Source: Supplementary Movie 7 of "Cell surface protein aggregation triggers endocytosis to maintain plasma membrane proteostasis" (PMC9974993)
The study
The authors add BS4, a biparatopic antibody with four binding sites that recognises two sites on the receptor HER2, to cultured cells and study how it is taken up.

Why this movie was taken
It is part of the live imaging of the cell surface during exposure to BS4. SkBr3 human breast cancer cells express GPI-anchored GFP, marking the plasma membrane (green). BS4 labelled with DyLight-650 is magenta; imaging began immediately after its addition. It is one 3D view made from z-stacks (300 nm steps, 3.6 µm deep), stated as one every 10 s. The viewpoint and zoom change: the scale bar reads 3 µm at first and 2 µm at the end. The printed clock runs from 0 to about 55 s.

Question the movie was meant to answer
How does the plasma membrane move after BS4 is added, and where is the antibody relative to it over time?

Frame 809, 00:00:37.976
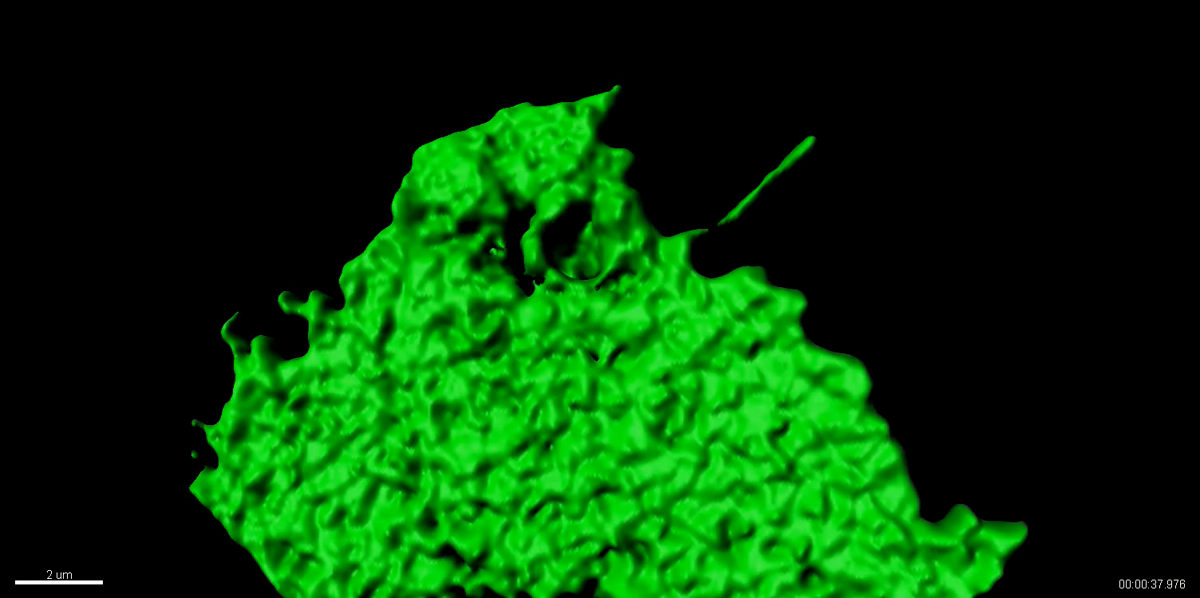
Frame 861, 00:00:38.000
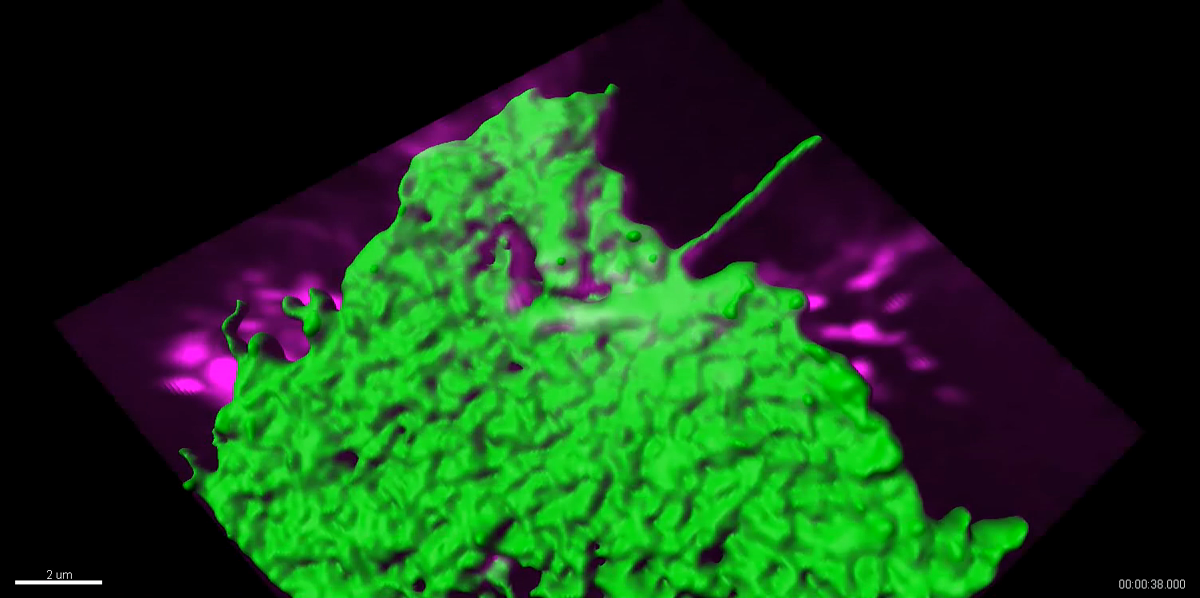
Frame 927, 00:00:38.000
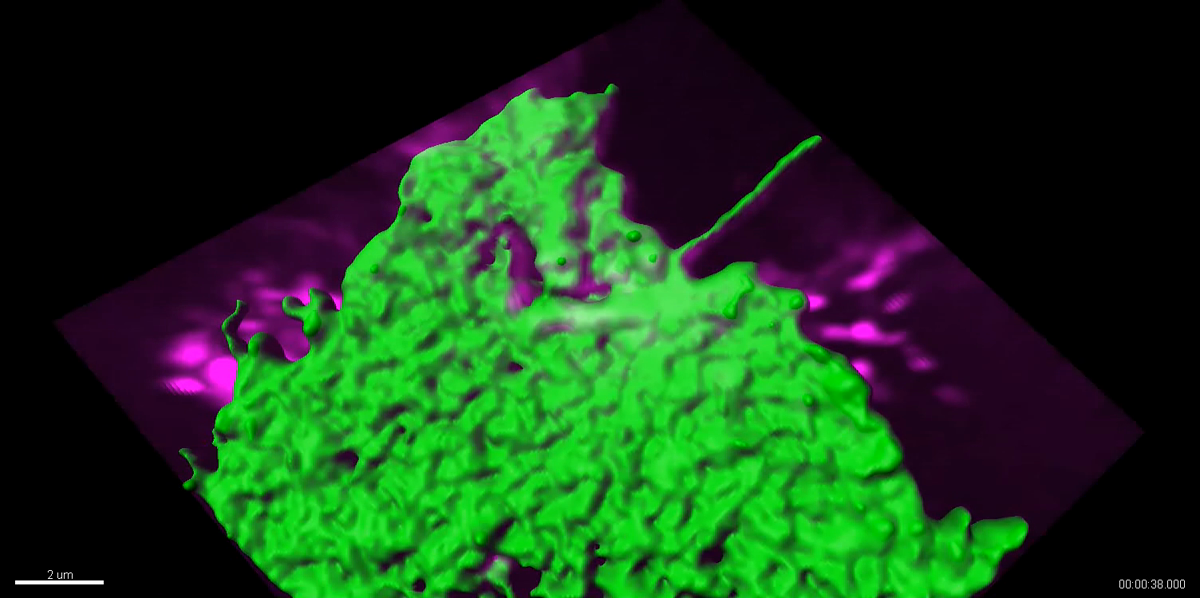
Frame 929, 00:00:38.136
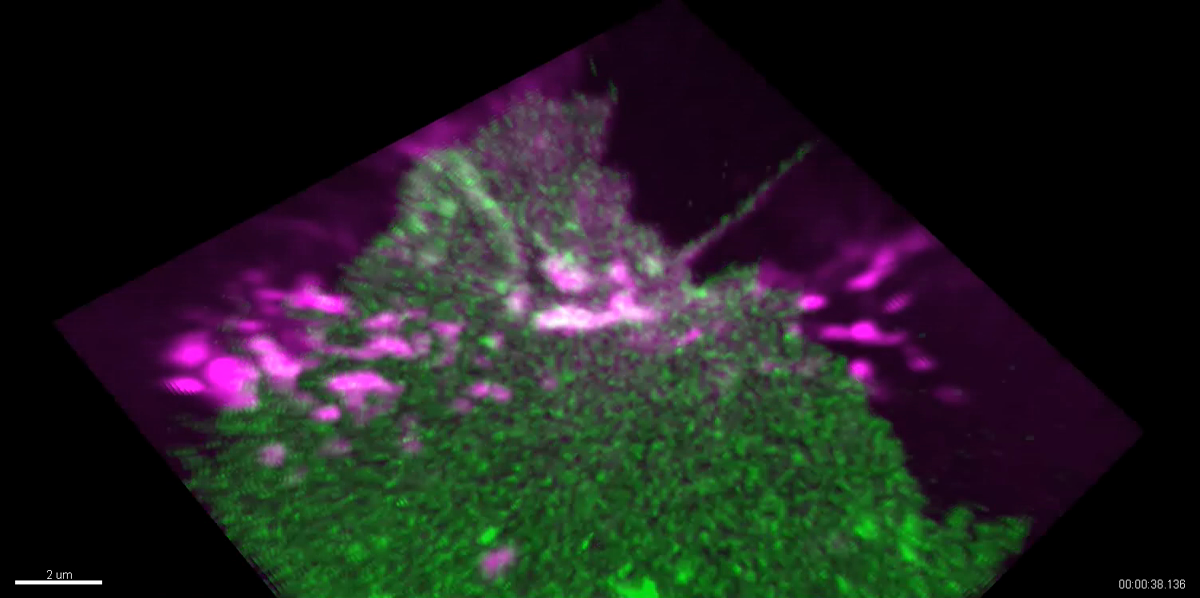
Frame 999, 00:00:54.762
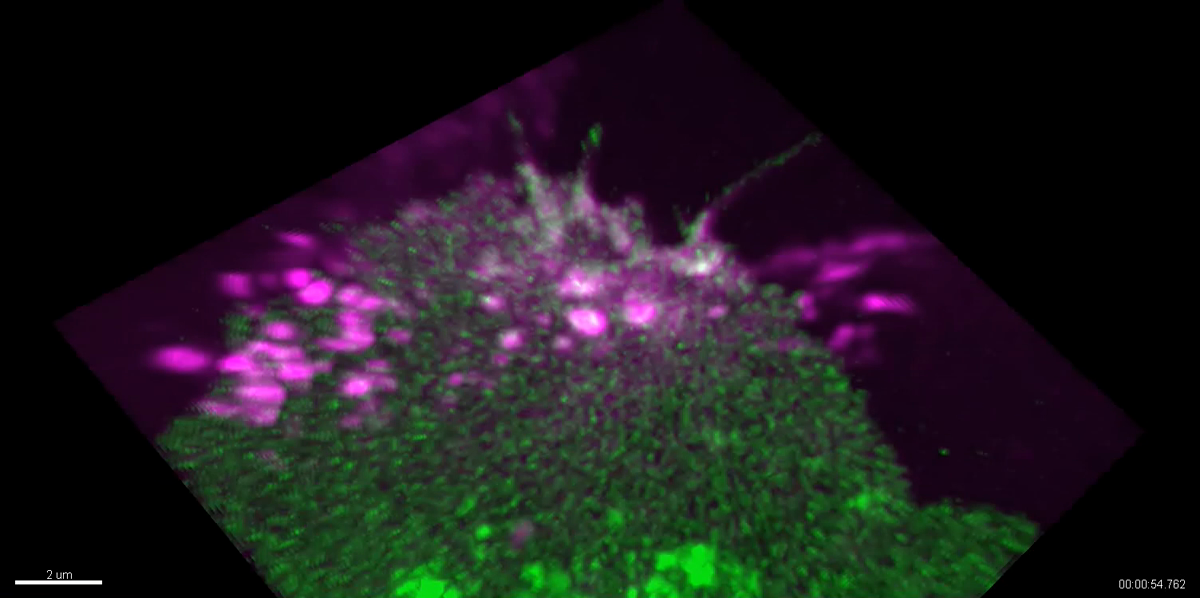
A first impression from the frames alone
One linear BS4-rich fold breaks up into several rounded bodies along the ruffle base, away from the mouth of the ring. Seen: with the view essentially fixed, a BS4 bar about 2.5 µm long at the basal ridge splits into short blocks (near stack 41), is dominated by one patch (near stack 47), and gives way to several rounded bodies by stack 54. They stay behind while the sheet in front spreads and withdraws. Inference: a collapsing linear fold may pinch off at several points along its length, giving several antibody-coated compartments, instead of one cup closing into one macropinosome. The obvious ring-shaped hollow (frames 723-809) may not be the structure that carries the antibody in. Caveat: BS4 was not displayed between stacks 30 and 38, so some of the bodies may already have existed before the bar appeared.

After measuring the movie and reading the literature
Antibody bar is a collapsed nested ring
In the one ruffle filmed, the bright antibody bar that seems to break into several bodies is the collapse of two curved membrane walls, and at least one of the later large bodies is first separable only about 100 seconds later while the sheet folds again, so breakup of a single fold is not shown.

The first reader saw an antibody bar break into blocks and then rounded bodies, and proposed that one linear fold pinches off at several points while the visible ring is a bystander. In this single event the sequence of shapes is real; that parentage is not shown. Sealing cannot be tested here: there is no quench, dextran or raw stack.

Frames 929-999 hold 17 stacks, ten seconds apart, from a still camera. The patch starts as a bar with an arm and a separate blob, becomes two blocks at stacks 40-41, one dominant patch at 47 and several bodies at 54. The lower block fades to a dot rather than dividing.

Supplementary Movie 6 shows the same cell from above and aligns at zero time offset (r = 0.80). Just before the bar appears there are two curved walls, an outer crescent and an inner ring, both rich in antibody and membrane marker. Mapped into the 3D view they fall on the bar and the upper block. So the bar was not a single fold, and the ring region carries antibody.

What each wall became is less sure. Two bodies, A and B, can be followed from stack 54 to 15 minutes at every link limit tried. Backwards, the dot reaches the outer wall at 5-6 px. A reaches the ring only at the loosest limit, where 12% of random starting points last as long. B is first separable at stack 48, about 100 s after the bar, as antibody signal in the region rises from 189k to 237k. A further body, C, cannot be tracked reliably.

Evidence against my reading: antibody stays bright somewhere along the old outer-wall line throughout, the wall had several peaks, and B emerges beside A, so wall material or fission may contribute. At stack 57 the bodies run together above threshold, so their number at 54 is no count of sealed compartments.

The paper already marks this patch: Fig. 2h arrows at 6:20 and 6:30 call it antibody in endocytic vesicles, and Supplementary Fig. 3g circles the cup. It describes membrane folding back and cups sealing. Both figures stop at 6:30. Several macropinosomes forming along the base of one ruffle are known from lattice light-sheet imaging of macrophages (PMC8355319).

What is left is the later fate of one patch in one cell, with no independent repeat in the movies opened. A collapsing nested cup followed by renewed folding is the best account, at about 60%; pinching of a fold remains possible at about 20%.

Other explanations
1. The fold, or the outer wall, pinches off at several points (first reader): about 20%. For: sub-peaks lie along the wall at stacks 36-42, the dot traces to it, and BS4 remains high along its line. Against: two walls rather than one, lower block mostly fades, B separable only at 48.
2. B is split off from A at stacks 48-51: about 35%, compatible with either reading. For: A falls 1113 to 809 px as a 319 px neighbour appears; the A-B valley deepens from about 235 to 139. Against: faint separate spot near (141,156) already at stack 47; total BS4 rises.
3. Independent bodies blurred into a bar: about 15%. For: 4-5 sub-peaks beforehand. Against: at stacks 36-37 they lie on continuous GFP-positive walls.
4. Display artefact: under 5%; a separate projection agrees, though saturation limits areas.
5. Bodies at stack 54 still open to the surface: not excluded; above threshold they run together as 4.36 µm2 at stack 57.

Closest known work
PMC8355319 (opened at search-word passages), nearest: 'Frequently, a single ruffle area produced multiple macropinosomes', forming along the length near the base of the primary ruffle. Same: several bodies at a ruffle base while the sheet continues. Differs: macrophages, PI3K probe, lattice light sheet, no crosslinking antibody.
PMC8042924 (opened at passages): ruffles collapse into bright compact structures after Rac1 switch-off. Differs: optogenetic, RPE1, no cargo.
PMC7551206, PMC10011572, PMC8213836 (search openings only): biparatopic HER2 antibodies cluster or internalise HER2.
Left as new: only the unreported fate of this patch after 6:30, in one event.

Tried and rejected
Threshold counting alone merges and splits the same bodies. A first registration fell in a poor optimum (+2 offset); two starts gave zero offset. My earlier claim that C tracks to stack 90 is withdrawn: it holds only at 6 px. My claim of continuous tracking of A to the ring is narrowed for the same reason. The neighbouring cup patch (stacks 41-47) as a second case: peaks lost after 0-1 stacks. Movie 1 cannot test parentage.

